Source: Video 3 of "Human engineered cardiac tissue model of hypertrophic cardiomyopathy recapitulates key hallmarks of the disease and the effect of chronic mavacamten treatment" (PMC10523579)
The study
The authors build small 3D heart tissues on the Biowire platform, where each tissue forms between two polymer (POMaC) wires. The tissues contain human iPSC-derived cardiomyocytes mixed 10:1 with human ventricular cardiac fibroblasts. Tissues carrying the cardiomyopathy mutation MYH7-R403Q are compared with a gene-corrected control, in structure, contraction, electrical activity, calcium and gene expression.

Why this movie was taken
It is an example of the calcium recordings. One living tissue, loaded with the calcium dye Calbryte 630 (red, brighter when calcium rises), is filmed in a single panel at 37 °C in the presence of 100 nM isoproterenol, a β-adrenergic agonist. Video 2 shows the same tissue untreated. The paper describes 1 Hz electrical field stimulation for these measurements. The legend does not say whether this tissue is mutant or control, and frame timing is not given. Scale bar 100 µm.

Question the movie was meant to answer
How does the calcium signal in the tissue behave over time in the presence of isoproterenol?

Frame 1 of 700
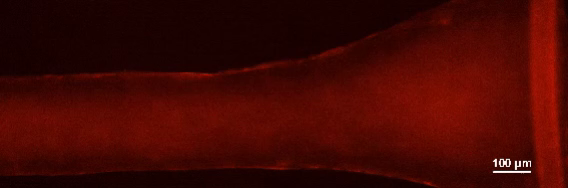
The tissue is a strip of human iPSC-derived cardiomyocytes and ventricular fibroblasts that has compacted into a narrow trunk and fans out where it grips a POMaC wire, the shape expected of cells pulling against a fixed anchor. The wire's glow cannot yet be read as calcium: it could be polymer autofluorescence, absorbed dye, or dye-loaded tissue wrapped around the wire, and one frame cannot separate these.

In cardiomyocytes generally, each action potential opens L-type channels, and the entering calcium triggers ryanodine receptors to release more from the sarcoplasmic reticulum. Calcium binds troponin and the myosin motors pull; SERCA and the sodium-calcium exchanger then clear it and the cell relaxes. Isoproterenol, through β-receptors, cAMP and PKA, is known to increase calcium entry and, by phosphorylating phospholamban, to speed reuptake. The experiment asks how the Calbryte 630 transients behave under that drive, presumably with 1 Hz pacing.

Here Calbryte is dim and diffuse along the trunk and into the flare, with no bright front or isolated active patch, so the tissue is probably near diastolic calcium, though one frame cannot set the baseline. The thin brighter rim may be surface cells that took up more dye, possibly a fibroblast-rich layer. Individual cells are not resolved, so the signal is a tissue-level sum, and the frame cannot reveal genotype.

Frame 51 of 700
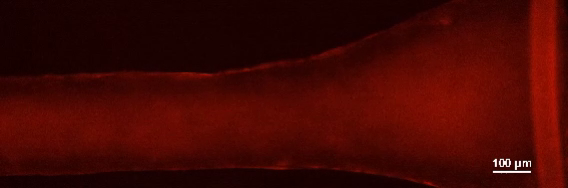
The tissue stays at rest through this stretch. Calbryte remains low and diffuse in both trunk and flare, with no upstroke or travelling front, and the trunk does not visibly shorten or pull the wire inward. The lack of both signals fits diastole: SERCA and the sodium-calcium exchanger are probably holding cytosolic calcium low, leaving the myosin largely disengaged. The flare may be slightly dimmer than at the start, which could be the tail of an earlier transient or dye bleaching, but the difference is close to the frame-to-frame noise.

This supports the earlier reading of a near-diastolic baseline. It does not show that isoproterenol has failed to act, because β-adrenergic stimulation mainly reshapes transients once an action potential triggers them. Without a known frame rate, these frames could simply fall within one interval between paced beats, though a very brief transient between the sampled moments cannot be excluded.

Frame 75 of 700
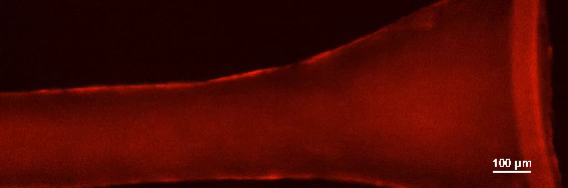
The tissue fires and contracts: an action potential probably swept through its coupled cardiomyocytes, opening L-type channels and releasing sarcoplasmic reticulum calcium almost everywhere at once. Calbryte has only begun to lift at frame 55, by under a tenth of its eventual rise, is past half its rise just after frame 56, and peaks throughout trunk and flare at frames 59–61, with no resolvable front. It then fades more gradually, as expected while SERCA and the sodium-calcium exchanger clear calcium. Force lags behind by three to four frames at half-rise: the wire has barely begun to bend at frame 57, reaches its greatest deflection, roughly 65–70 µm, near frames 67–71 as calcium falls, and is recoiling by frame 75. This delay is consistent with calcium binding troponin and crossbridges pulling against an elastic load.

The wire band and rim also brighten, so some of the wire's light probably comes from cells wrapped around it, and the rim likely includes cardiomyocytes, although movement through focus contributes. One beat cannot isolate isoproterenol's effect.

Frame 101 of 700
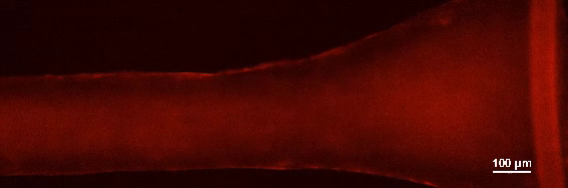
The tissue completes relaxation and settles into diastole. As SERCA and the sodium-calcium exchanger lower cytosolic calcium, it probably leaves troponin, crossbridges detach, and the bent wire springs back, stretching the tissue. The wire recoils about 45 µm, more than half of it by frame 79 and nearly all by frame 84, while the trunk shifts sideways back to its resting position. Calbryte continues to fade through trunk and flare until about frame 84, then changes little. The rim dims too, through falling calcium, movement through focus, or both.

Mechanical activity thus lasts roughly 25–30 frames, followed by quiet through frame 101, without a second upstroke, stray calcium release or aftercontraction in the sampled frames. The return is complete, with no sign of residual tension. Isoproterenol is known to speed such clearance through phospholamban phosphorylation, but attributing this decay to it requires comparison with the untreated recording.

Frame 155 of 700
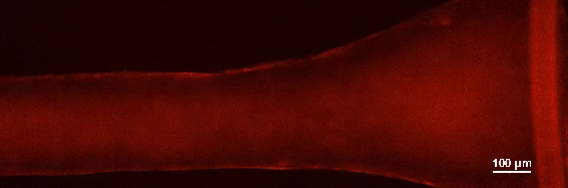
The tissue holds in diastole throughout this interval. Calbryte stays low and diffuse in trunk and flare, and the wire keeps its resting position, so the cardiomyocytes are probably keeping cytosolic calcium low with little active force while the sarcoplasmic reticulum stays loaded. At frame 155 the whole tissue brightens by just under a tenth of the first transient's height. That is small, but several times the frame-to-frame flicker once averaged over the tissue, and it comes without movement. It has the size and look of frame 55, exactly 100 frames earlier, so it is probably the foot of the next transient.

No other tissue-wide beat or visible local calcium rise occurs in between. Isoproterenol can promote spontaneous firing and calcium leak in cardiomyocytes generally, but nothing at tissue scale suggests it here; small local sparks would not be resolved. If pacing is 1 Hz with one response per stimulus, the movie runs at roughly 100 frames per second, and mechanical activity lasted about 0.3 seconds at most.

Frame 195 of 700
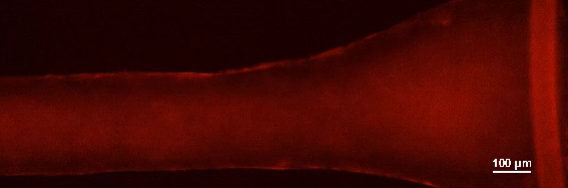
The tissue fires a second coordinated beat. From the foot at frame 155, Calbryte is past half its rise by about frame 156 and peaks throughout trunk and flare at frames 159–161, again with no resolvable front, as expected if gap-junction-coupled cardiomyocytes release stored calcium nearly together. Calcium leads force: the signal is near its peak at frame 161, when the wire has moved about 45 µm. By 168 the signal is fading while the wire reaches roughly 70 µm, matching the first beat. Crossbridges probably go on pulling as SERCA and the sodium-calcium exchanger clear calcium. Recoil is fastest between 175 and 182 and essentially complete by 188.

The inward pull exposes a beaded layer on the wire's far side, supporting the view that tissue wraps around it.

The two upstrokes are 100 frames apart to within a fraction of a frame. If each follows a 1 Hz stimulus, the movie runs near 100 frames per second and contraction lasts about 0.3 seconds. One interval cannot establish regularity or distinguish paced from spontaneous firing.

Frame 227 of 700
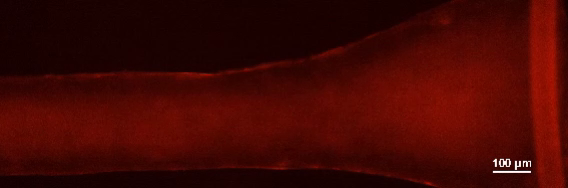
The tissue is back in diastole and stays there. After the second beat, the wire holds its resting position to within a few micrometres and the trunk does not shift, so the cardiomyocytes are probably generating little active force. Calbryte stays low and diffuse, perhaps fading slightly in the flare. That fade could be a slow tail of calcium removal or dye bleaching, but it is close to the flicker between frames.

This second rest matches the first: no early upstroke, local flare of calcium or aftercontraction is seen, although events confined to single cells would not be resolved. Isoproterenol can overload the sarcoplasmic reticulum and provoke such releases in cardiomyocytes generally, but nothing at tissue scale suggests that here. About 65–72 frames have passed since the last upstroke, so the silence still fits the earlier interval of roughly 100 frames. If that rhythm holds, the next beat should begin around frames 251–269, which would test its regularity.

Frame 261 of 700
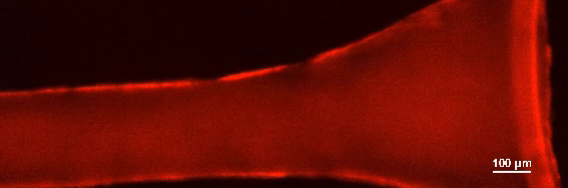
The tissue fires its third coordinated beat, on the rhythm set by the first two. Calbryte has just begun to lift at frame 255, by under a tenth of its rise, with the wire unmoved. By frame 261 calcium has risen through trunk, flare and rim together, with no resolvable front, and crossbridges have already pulled the wire inward about 45–50 µm while the trunk shifts sideways. Such a fast joint rise suggests that gap-junction coupling, a shared field stimulus, or both triggered sarcoplasmic reticulum release nearly everywhere at once.

The predicted window of frames 251–269 is met. Frame 261 repeats frame 161 almost exactly, and the three upstrokes are spaced 100 frames apart to within a fraction of a frame, with no extra tissue-wide beat between them. This regularity favours capture by 1 Hz pacing at roughly 100 frames per second, although regular spontaneous firing remains possible. The similar early pull suggests that release and force are reproducible from beat to beat, but this beat's decay is still to come.

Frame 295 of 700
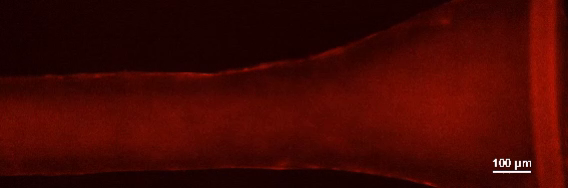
The tissue finishes its third beat and returns to diastole, with force again outlasting the calcium that triggered it. Calbryte is already fading throughout trunk and flare by frame 267, while the wire is at or near its greatest pull, close to 70 µm. By frame 278 much of the calcium signal has gone, roughly 85% of it, yet the tissue still holds about 40% of that pull. Crossbridges and the stretched tissue probably relax more slowly than SERCA and the sodium-calcium exchanger lower cytosolic calcium, although dye kinetics also shape the apparent delay. Recoil is fastest between about frames 274 and 280 and essentially complete by frame 284, and no aftercontraction or second rise follows through frame 295.

Size and timing closely match the second beat shifted by 100 frames, so each release seems to be followed by a similar sarcoplasmic reticulum refill. Such quick, full relaxation is compatible with β-adrenergic drive, but only the untreated recording can show whether isoproterenol shortened it.

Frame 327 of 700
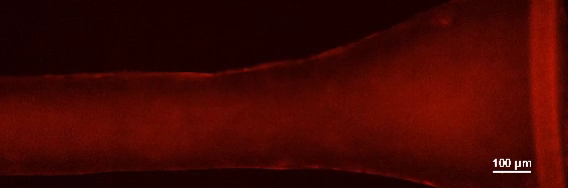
The tissue rests through its third full diastole. Calbryte stays low and diffuse in trunk and flare, and the wire and trunk hold their resting positions, so SERCA and the sodium-calcium exchanger are probably keeping cytosolic calcium low while the myosin bears little active load. The trunk and flare may dim very slightly, but by no more than the flicker between neighbouring frames, so neither a slow calcium tail nor dye bleaching can be claimed.

The rest position matches those after the first two beats, which argues against tension building up from beat to beat. No tissue-wide early beat, visible local calcium rise or aftercontraction follows, so these frames still give no sign of the triggered activity that isoproterenol can provoke in cardiomyocytes generally, though single-cell events would be missed. About 66–72 frames have passed since the last upstroke. If the rhythm of roughly 100 frames holds, the fourth should begin near frames 353–362.

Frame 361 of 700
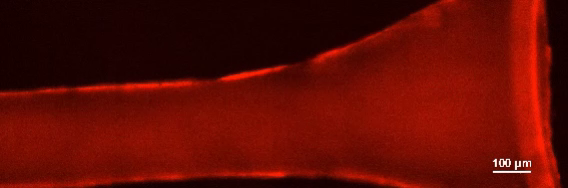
The tissue stays in diastole until the fourth beat starts at about frame 355, inside the predicted window. At frame 355 Calbryte is just lifting off its resting level, with the wire and trunk unmoved. By frame 361 it is bright through trunk, flare and rim with no resolvable front, so the coupled cardiomyocytes have again released stored calcium nearly together. Crossbridges have already pulled the wire inward about 45–50 µm and drawn the trunk sideways by up to about 35 µm, closely repeating frame 261.

The upstrokes have now come at three successive intervals of 100 frames, each to within a fraction of a frame, with no extra tissue-wide beat among them. Isoproterenol is known to speed spontaneous firing in iPSC-derived cardiomyocytes, so such an even rhythm suggests that 1 Hz pacing still sets the rate, although a steady intrinsic pacemaker is not excluded. The repeated early pull also suggests that sarcoplasmic reticulum refilling and release are near steady state, with no obvious alternation of strong and weak beats; this beat's decay remains to be seen.

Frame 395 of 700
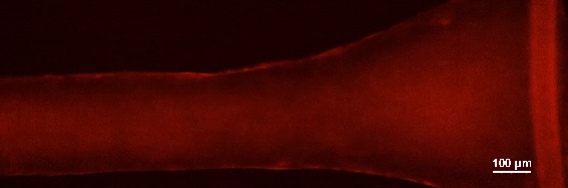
The tissue completes its fourth beat and relaxes fully, again holding force after its calcium has begun to fall. Calbryte is already fading at frame 367, when the cardiomyocytes pull the wire inward to about 65–70 µm, the largest deflection of the beat. At frame 372 the signal has dropped clearly, yet most of that pull remains. About 40% is left at frame 378, and recoil is essentially complete by frame 384, as calcium nears its resting level. Crossbridge detachment and tissue stretch, rather than calcium removal alone, therefore probably limit relaxation.

The trunk still keeps roughly 70% of its sideways shift at frame 378, then swings back by frame 384. This probably reflects how the tissue is suspended between its anchors, so sideways motion is not a simple measure of force.

The course closely repeats the third beat 100 frames later, strengthening the case against alternans. No aftercontraction or second tissue-wide calcium rise follows through frame 395.

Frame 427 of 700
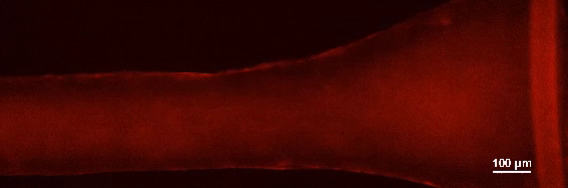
The tissue rests through its fourth diastole with no visible change. Calbryte stays low and diffuse in trunk and flare, varying only by flicker, and the wire and trunk hold the resting positions seen after earlier beats, so SERCA and the sodium-calcium exchanger are probably keeping calcium low while few crossbridges bear load.

Even at rest the wire is slightly bowed. That may reflect passive tension from the compacted tissue and its fibroblast-made matrix, although the wire could simply have been mounted that way.

The tissue now spends about 70 of every 100 frames quiet, ample time in each cycle for sarcoplasmic reticulum refilling. No early tissue-wide beat or aftercontraction appears, so isoproterenol is still not provoking visible triggered activity, with single-cell events beyond detection. About 66–72 frames have passed since the last upstroke; if the rhythm holds, the fifth should begin near frames 454–463.

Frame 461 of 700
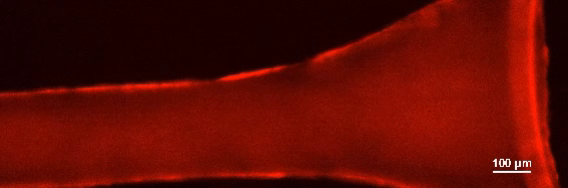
The tissue begins its fifth beat, and this time the frames catch calcium release clearly ahead of force. Calbryte is still at rest at frame 453. By frame 455 it has made more than half its rise throughout trunk, flare and rim with no resolvable front, yet the wire and trunk have barely moved. By frame 461 calcium is near its peak, and the cardiomyocytes have pulled the wire inward about 50–55 µm. The wire reaches half its pull three to four frames after calcium reaches half its rise, about 35 milliseconds at the presumed 100 frames per second. This fits the time calcium needs to bind troponin, recruit crossbridges and take up elastic slack.

The rim and wire band brighten before appreciable movement, so movement through focus cannot explain it all. This strengthens the view that calcium-cycling cells line the surface and wrap the wire.

Compared with earlier beats, calcium and wire together run about one frame ahead: frame 455 is well into the rise, whereas frame 355 was only its foot. The shift is too small to tell slightly early activation from a skipped frame. Beats remain close to 100 frames apart, with no extra tissue-wide beats, which still favours 1 Hz capture over spontaneous firing without proving it.

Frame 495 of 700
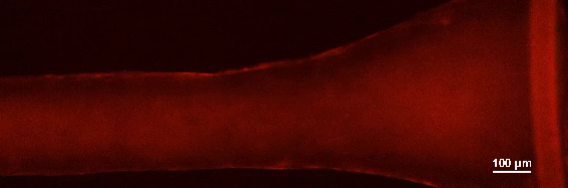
The tissue completes its fifth beat and relaxes fully, giving a direct view of how force outlasts calcium. At frame 461 calcium is near its peak and the wire is pulled inward about 55 µm. By frame 467 Calbryte is fading, yet the cardiomyocytes have drawn the wire to nearly 70 µm. At frame 472 the wire is back near 55 µm, but with less than half of the calcium signal left. Similar pull at two calcium levels suggests that bound calcium and attached crossbridges lag cytosolic calcium, with tissue viscoelasticity and dye kinetics possibly contributing.

Because the wire's position nearly matches at frames 461 and 472, movement through focus poorly explains the dimming of the rim, wire edge and beaded far-side layer. This further supports calcium-cycling cells there.

About 40% of the pull remains at frame 478; the wire and trunk then swing back by frame 484, repeating earlier beats. The beat runs one frame ahead of its predecessors through frame 473, then falls exactly back into step by frame 475, calcium and wire together. Living tissue is unlikely to shift that abruptly, so the early upstroke is probably a skipped frame, later made up by a repeated one, and not early activation. No aftercontraction or tissue-wide early release follows through frame 495.

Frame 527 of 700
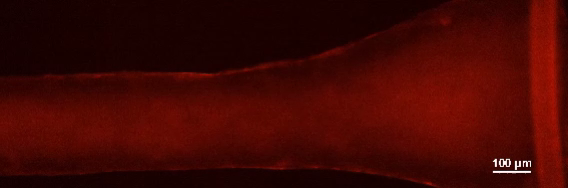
The tissue rests through its fifth diastole without visible change. Calbryte stays low and diffuse in trunk and flare, with differences no larger than flicker, and the wire and trunk hold the same resting positions as before. SERCA and the sodium-calcium exchanger are therefore probably still balancing any calcium entry or leak, with few crossbridges bearing load.

Five beats have now each been followed by a return to the same resting length and a similarly low signal. That argues against diastolic calcium or tension building up under isoproterenol over these few seconds, although an uncalibrated dye could hide a small rise. Again no early tissue-wide beat or aftercontraction appears; events in single cells would be missed.

About 72 frames have passed since the last upstroke, so the silence fits the established rhythm. If the fifth beat's one-frame lead was only a frame-timing slip, the sixth should begin near frames 554–557, 100 frames after the beats before it would predict.

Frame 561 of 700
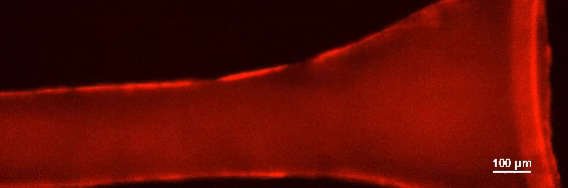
The tissue fires its sixth beat, starting at about frame 555, as expected if the fifth beat's slight lead was a frame-timing slip. At frame 555 Calbryte has only begun to lift, by under a tenth of its rise, with the wire and trunk unmoved. By frame 561 calcium is high in trunk, flare, rim and the layer around the wire, with no resolvable front, and crossbridges have pulled the wire inward about 45–50 µm and drawn the trunk sideways by up to about 35 µm. Release and early force therefore match the earlier beats at this phase, with no sign of a weakened sarcoplasmic reticulum.

The upstroke falls 200 frames after the fourth, to within a fraction of a frame. A truly early fifth beat would have had to be followed by an exactly compensating pause, so the rhythm probably never shifted. With no extra tissue-wide beat, this still favours 1 Hz capture over isoproterenol-driven spontaneous firing without proving it.

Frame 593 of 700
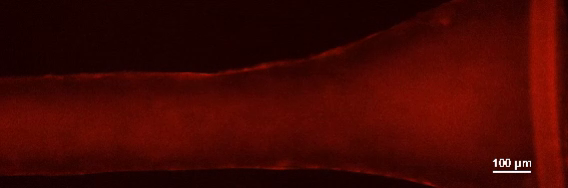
The tissue completes its sixth beat and returns to diastole on the same course as before. Calbryte is only slightly lower at frame 566, when crossbridges have drawn the wire in to about 70 µm, the largest sampled pull. At frame 572 the wire is still held near 60 µm, slightly more than at frame 561, yet calcium is clearly lower in trunk, flare, rim and the beaded layer. This repeats the fifth beat's lag of force behind calcium.

Recoil is fastest between frames 572 and 582, by which point Calbryte is close to rest. About 10 µm of pull remains and disappears by frame 588, probably the last crossbridges detaching and tissue stretching out. The trunk again holds most of its sideways shift until frame 577, then swings back.

Peak pull and resting length are unchanged, so there is still no sign of fatigue, alternans or residual tension under isoproterenol, and no aftercontraction follows through frame 593.

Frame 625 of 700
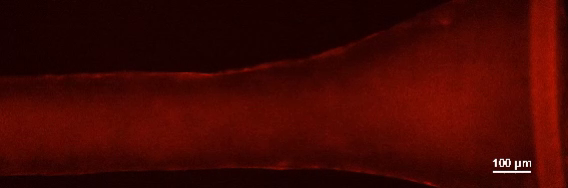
The tissue rests through its sixth diastole without visible change. Calbryte stays low and diffuse in trunk and flare, with small differences that do not exceed flicker, and the wire and trunk keep the resting positions they regained after the last beat. The cardiomyocytes are therefore probably still balancing calcium leak and entry against SERCA and sodium-calcium exchange, with few crossbridges under load.

After six beats, this is the same quiet state as before the first, so nothing here suggests that isoproterenol is driving a gradual build-up of diastolic calcium or tension over the recording, within the limits of an uncalibrated dye. No early tissue-wide beat or aftercontraction appears, although single-cell releases would be missed.

About 64–70 frames have passed since the last upstroke, so the silence fits the established rhythm. If it holds, the seventh beat should begin near frames 654–662.

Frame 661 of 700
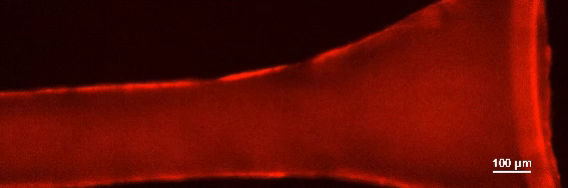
The tissue fires its seventh beat, starting at about frame 655, inside the predicted window. Calbryte is just lifting from rest at frame 655, with the wire and trunk unmoved. By frame 661 calcium has risen in trunk, flare, rim and the beaded layer around the wire, with no resolvable front, and the cardiomyocytes have already pulled the wire inward about 45–50 µm. This early pull matches frames 261 and 561, so sarcoplasmic reticulum refilling probably still keeps pace with release.

The trunk's sideways swing is largest far from the wire, roughly 35 µm, and tapers toward the flare. The tissue probably pivots near its attachment as it shortens, supporting the view that sideways motion is not a simple measure of force.

Over six intervals, beats average 100 frames apart with no extra tissue-wide beat, so isoproterenol has not visibly broken the rhythm. This still favours 1 Hz capture without excluding a steady intrinsic pacemaker.

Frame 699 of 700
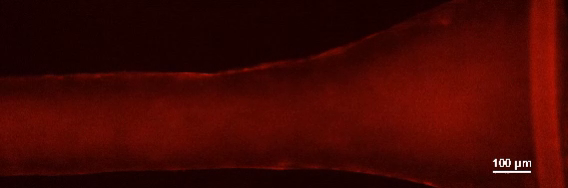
The tissue completes its seventh beat and ends the recording in diastole. By frame 667 crossbridges have drawn the wire inward to nearly 70 µm while Calbryte is already falling. At frame 674 calcium has clearly fallen in trunk, flare, rim and beaded layer, yet the wire is still held near 50 µm, slightly more than at frame 661, so force again outlasts calcium. Recoil is then abrupt: about 13 µm of pull remains at frame 680, and it is essentially gone by frame 686. The trunk keeps nearly its full sideways shift until frame 674 before swinging back. No aftercontraction follows.

Across all seven beats, calcium behaves as brief, tissue-wide transients 100 frames apart, with similar pulls and full returns to rest. SERCA and the sodium-calcium exchanger probably stay in balance with release under isoproterenol, with no visible overload or arrhythmia. This recording alone cannot show whether the drug enlarged or shortened the transients; genotype stays unknown.

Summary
The tissue works as a small beating muscle. Cardiomyocytes probably fire together, release calcium from the sarcoplasmic reticulum and pull on the elastic wire through crossbridges. SERCA and the sodium-calcium exchanger then lower calcium, and the wire springs back. At rest (frames 1, 195, 527, 699), Calbryte is low and the wire holds one position. Seven tissue-wide beats begin near frames 55, 155, 255, 355, 454, 555 and 655, 100 frames apart on average. Calcium rises through trunk, flare and rim with no resolvable front (frame 361), peaking about five frames after the foot. The wire moves inward nearly 70 µm, reaching this 10–14 frames after the foot, while calcium is already falling, and is essentially back by about 30 frames. The kymograph shows seven similar wire excursions, each followed by full return, with no extra contraction. If 1 Hz pacing captures every beat, the movie runs near 100 frames per second and each contraction lasts about 0.25–0.3 seconds. Biowire tissues of this kind are reported not to beat spontaneously [PMC10988518], which supports pacing.

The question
In isoproterenol, calcium behaves as brief, synchronous, regularly repeating transients: a fast rise, a slower fall and a quiet diastole filling about 70 of every 100 frames. Frames 55–84, 261–284 and 361–384 show the cycle. The flare signal rises about 31% above rest in every beat and is above half-height for about 15 frames. I saw no tissue-wide early beat, alternans, aftercontraction or rising resting signal; rest dims by about 2.5% in tissue and wire band alike, probably bleaching.

The same tissue untreated (Video 2) also beats every 100 frames or so, but its transients rise only about 16% and stay above half-height for 23–24 frames, and the wire moves about 42 µm. The drug recording therefore shows larger, shorter transients and stronger, faster beats at an unchanged rate. This agrees with isoproterenol's effects in Biowire tissues [PMC10988518] and with phospholamban phosphorylation, which the movie does not report. It is one tissue without a time control, and its untreated resting signal was brighter, so the amplitude ratio is less secure than the shortening. Movement complicates amplitudes, single-cell events would be missed, and genotype is unknown.

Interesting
Calcium-cycling cells probably wrap the wire. The wire band brightens before it moves, as at frame 455, and the kymograph shows a bright edge before each excursion. I am fairly confident; wire autofluorescence may add a steady component. Optical sections with troponin and fibroblast markers, plus dye-free wires, would test it.

Force outlasts calcium. The pull is similar at frames 461 and 472, but calcium is much lower at 472. The lag is clear; its cause is not. Slow crossbridge detachment, tissue viscoelasticity or dye kinetics could contribute. In other iPSC microtissues, thick-filament mutations including R403Q prolonged relaxation without changing calcium handling [PMC6335568]. Simultaneous force and calcium recordings with a faster dye, a myosin inhibitor and both genotypes would separate these.

The relaxation lag hardly changes with the drug. The wire loses half its pull about five to six frames after calcium has half fallen, with isoproterenol or without, although calcium's own time course shortens by about eight frames. Faster calcium clearance may therefore account for most of the faster relaxation, with little change in the step from calcium to force. Confidence is moderate, because dye kinetics and wire elasticity could set a fixed lag. Dose series in several tissues, with and without SERCA inhibition, would test it. The fifth beat's apparent one-frame lead is probably a frame-timing slip, because calcium and wire both fall back into step between frames 473 and 475.

